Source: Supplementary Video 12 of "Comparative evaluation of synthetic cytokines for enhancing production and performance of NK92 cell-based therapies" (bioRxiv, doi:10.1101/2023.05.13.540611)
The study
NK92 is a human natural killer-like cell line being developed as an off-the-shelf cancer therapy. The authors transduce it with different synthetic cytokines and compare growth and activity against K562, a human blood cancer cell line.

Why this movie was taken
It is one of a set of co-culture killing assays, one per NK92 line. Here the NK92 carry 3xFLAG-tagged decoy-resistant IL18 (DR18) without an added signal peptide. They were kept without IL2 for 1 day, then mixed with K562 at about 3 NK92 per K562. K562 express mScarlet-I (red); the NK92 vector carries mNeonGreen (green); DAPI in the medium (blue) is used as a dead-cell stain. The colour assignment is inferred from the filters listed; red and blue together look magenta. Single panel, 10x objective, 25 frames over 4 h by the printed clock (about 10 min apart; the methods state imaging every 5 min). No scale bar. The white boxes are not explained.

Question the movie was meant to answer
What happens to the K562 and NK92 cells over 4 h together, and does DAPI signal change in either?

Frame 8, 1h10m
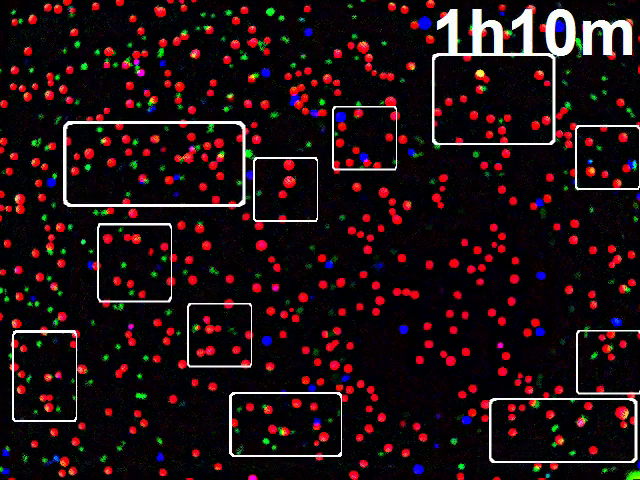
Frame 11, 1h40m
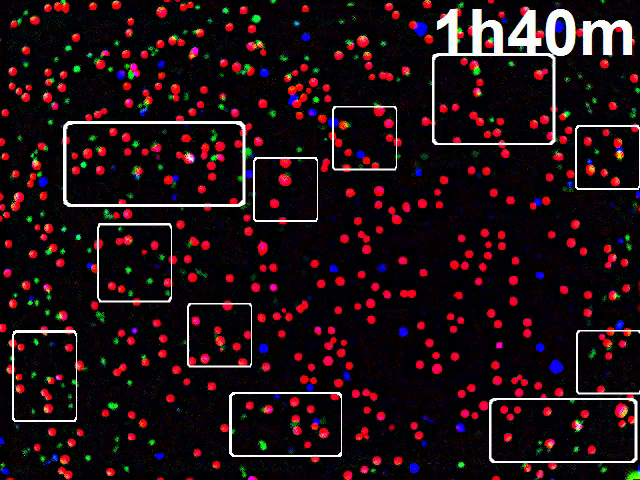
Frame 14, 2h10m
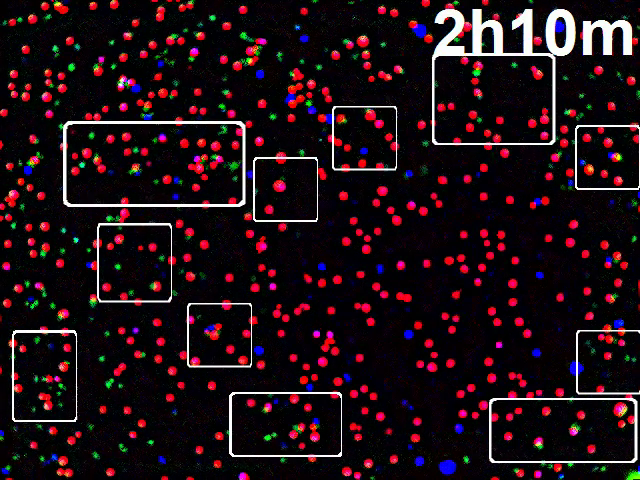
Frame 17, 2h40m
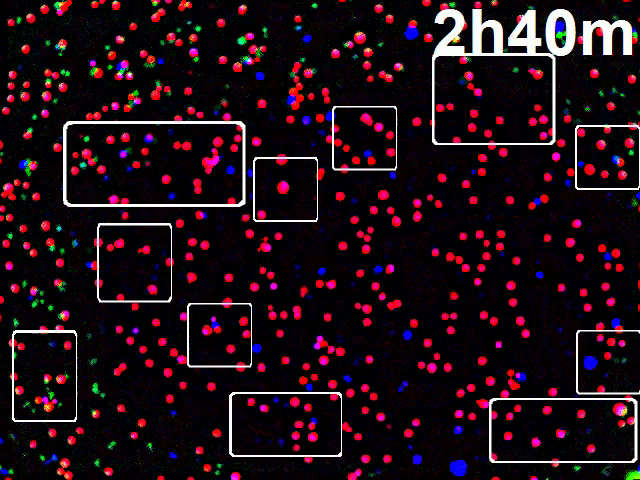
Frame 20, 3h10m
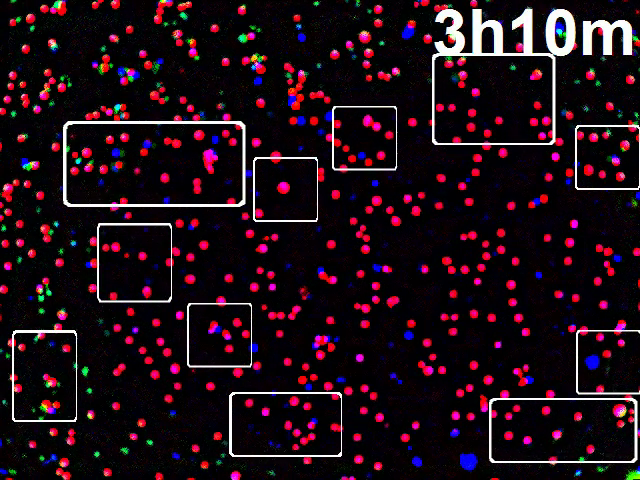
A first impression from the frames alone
Whole K562 population slowly gains a faint DAPI signal while keeping mScarlet-I. Frames: K562 shift together from DAPI-excluding at 0h10 to faintly positive at 4h00, while the medium stays dark and mScarlet-I is kept. Per the summary, the typical signal rises about fourfold, is nearly absent with K562 alone and is similar with control-vector NK92. Known: DAPI enters live cells slowly, and open hemichannels or large-pore channels can admit such dyes. Inference: a soluble product of the co-culture, perhaps ATP or granule contents from lysed cells, could raise small-dye uptake in K562 that were never touched. Different dye dose, medium carry-over or display scaling between wells could do the same. If real, a low DAPI threshold would count living bystanders as killed.

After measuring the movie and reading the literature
Most leukaemia cells slowly gain the "dead-cell" dye
In 2 of 6 movies of the set most leukaemia cells slowly took up the blue "dead-cell" dye while staying red; uneven dye loading between wells is the likeliest cause, but an effect of simply adding NK92 cells cannot be excluded and no cause was tested.

What cannot be settled comes first. No movie matches dye dose between K562 with and without NK92, no raw files are available, and survival of the blue K562 was not tested. The mechanism is therefore open.

The slow dye gain itself is real. In V12 the median blue of K562 climbs from 12 to 78 of 255 while red stays constant. About 66 of 72 K562 followed from 0h10 to 4h00 rise, nearly in a straight line, and only 2 make a large jump. Using only sharp, bright K562 gives the same curve. This differs from the saturated nuclei of cells that die abruptly.

The first reader's picture of never-touched K562 does not hold. The central zone holds many dim NK92 at 0h10, whose green fades.

Across movies, the strong rise is in 2 of 6: V12 and the vector control V8, with like curves. It is weak in V4 (K562 alone), V5, V13 and V14. V14 is informative: similar visible NK92, obvious individual kills, yet bulk K562 go only 14 to 23. With V8 equal to V12 despite different killing in Fig. 5F, this argues that active killing is not the driver. The argument has limits: vector-control NK92 still inhibit K562 somewhat (Figs 1K, 5), V8 shows 5 of 41 tracks with large steps, and V14 seems to come from another run with unknown scaling.

One result goes against my reading. V4 appears to share a run with V8 and V12. Its K562 defocus later, but in the first 80 min the sharp ones are flat, -0.8 per h against 13.8 and 13.3. So within that run the rise goes with having NK92 suspension in the well. Unequal dye remains possible, and I put well-specific loading at about 50%; a killing-independent effect of added NK92 about 25%; a product of killing about 12%. The starting number of dead non-red cells, 23-25 in V12 and V8 against 2-9 elsewhere, follows the creep and suits the second idea. K562 at the field centre end brighter than at the edge, so light or uneven illumination may contribute.

The paper does not report it. Its 20 h kinetics use red counts, and its flow assays add DAPI at the end, so its conclusions need not change. Gradual DAPI entry into unlysed cells is an established readout of open channels (PMC13345830). The practical point: a blue threshold of 40 would score 85% of V12 and 83% of V8 K562 as positive at 4 h, making a control line look as lethal as DR18.

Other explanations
1. Adding NK92 suspension raises K562 dye uptake without killing (conditioned medium, debris, ATP from NK92 already dead): about 25%. For: V4 flat in focus, V8 and V12 both rise; more bright blue non-red bodies at frame 2 in V12 and V8 (23, 25) than V14 (9), V13 (3), V5 (4), V4 (2), an ordering that matches the creep. Against: V14 with matched visible NK92 is nearly flat; dye dose not matched.
2. Soluble product of active killing or lysed K562: about 12%. For: as rival 1, and V8 has some deaths. Against: V14 has kills without much creep; V8 equals V12. V14 is from the probable other run with unknown scaling, so this is not decisive.
3. Display scaling or processing as the main cause of the between-movie contrast: about 8%. For: 8-bit, background-subtracted, compressed; noise differs between groups and falls within V13 and V14 after frame 2 (6.6→4.0). Against: V4, V8 and V12 have like noise at frame 2 (5.9-6.2) and differ tenfold in slope.
4. Light-driven permeabilisation or uneven blue illumination: about 5%. For: centre brighter than edge in V12 and V8. Against: V4 gets the stated same imaging and does not rise.
5. Red-to-blue bleed: under 2%; red is constant and V4 red cells stay dark in blue.

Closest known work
Nearest opened: PMC13345830 (passages): time-lapse DAPI entry as a permeability tracer in HeLa cells; parental cells take up little, cells with open CALHM1 or connexin channels more. Same: graded DAPI gain without lysis. Differs: no NK cells, no K562, no killing assay. What is left as new is only that it happens in most K562 of 2 of 6 NK92 co-culture movies, cause untested.
PMC4820656 (opened at passages): NK killing of K562 scored by calcein; spontaneous death in few percent; no DAPI creep in the passages read.
PMC12207590 (opened): cation transporter substrates; DAPI not mentioned, so no support for that route.
Abstracts only: PMC3966854 (P2X7 dye uptake), PMC4496231 (DAPI exclusion as imperfect viability test), PMC6621951 (leukocyte bystander injury).
That DAPI slowly enters live cells is general knowledge; I found no direct paper for K562.

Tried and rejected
Sudden deaths averaging into a rise: rejected, 2 of 72 tracks step by over 60. Defocus as the reason V4 is flat: I first favoured it; sharp-cell analysis rejects it for frames 2-9 and leaves later frames untestable. "No spatial gradient": withdrawn, centre exceeds edge in V12 and V8. Red bleaching or crosstalk: red steady. Medium DAPI from background: uninformative after background subtraction; it falls 6.5→4.3 in V12 and V8, 6.9→5.8 in V4. Shared K562-blue fluctuations as a run marker: rejected, they correlate between all six movies (0.41-0.78). Counting central faint blue bodies: unreliable, 34 faint objects already at frame 2 from colour noise. DR18-specific effect: V8 equals V12; V13 has too few visible NK92 (52) to test it.

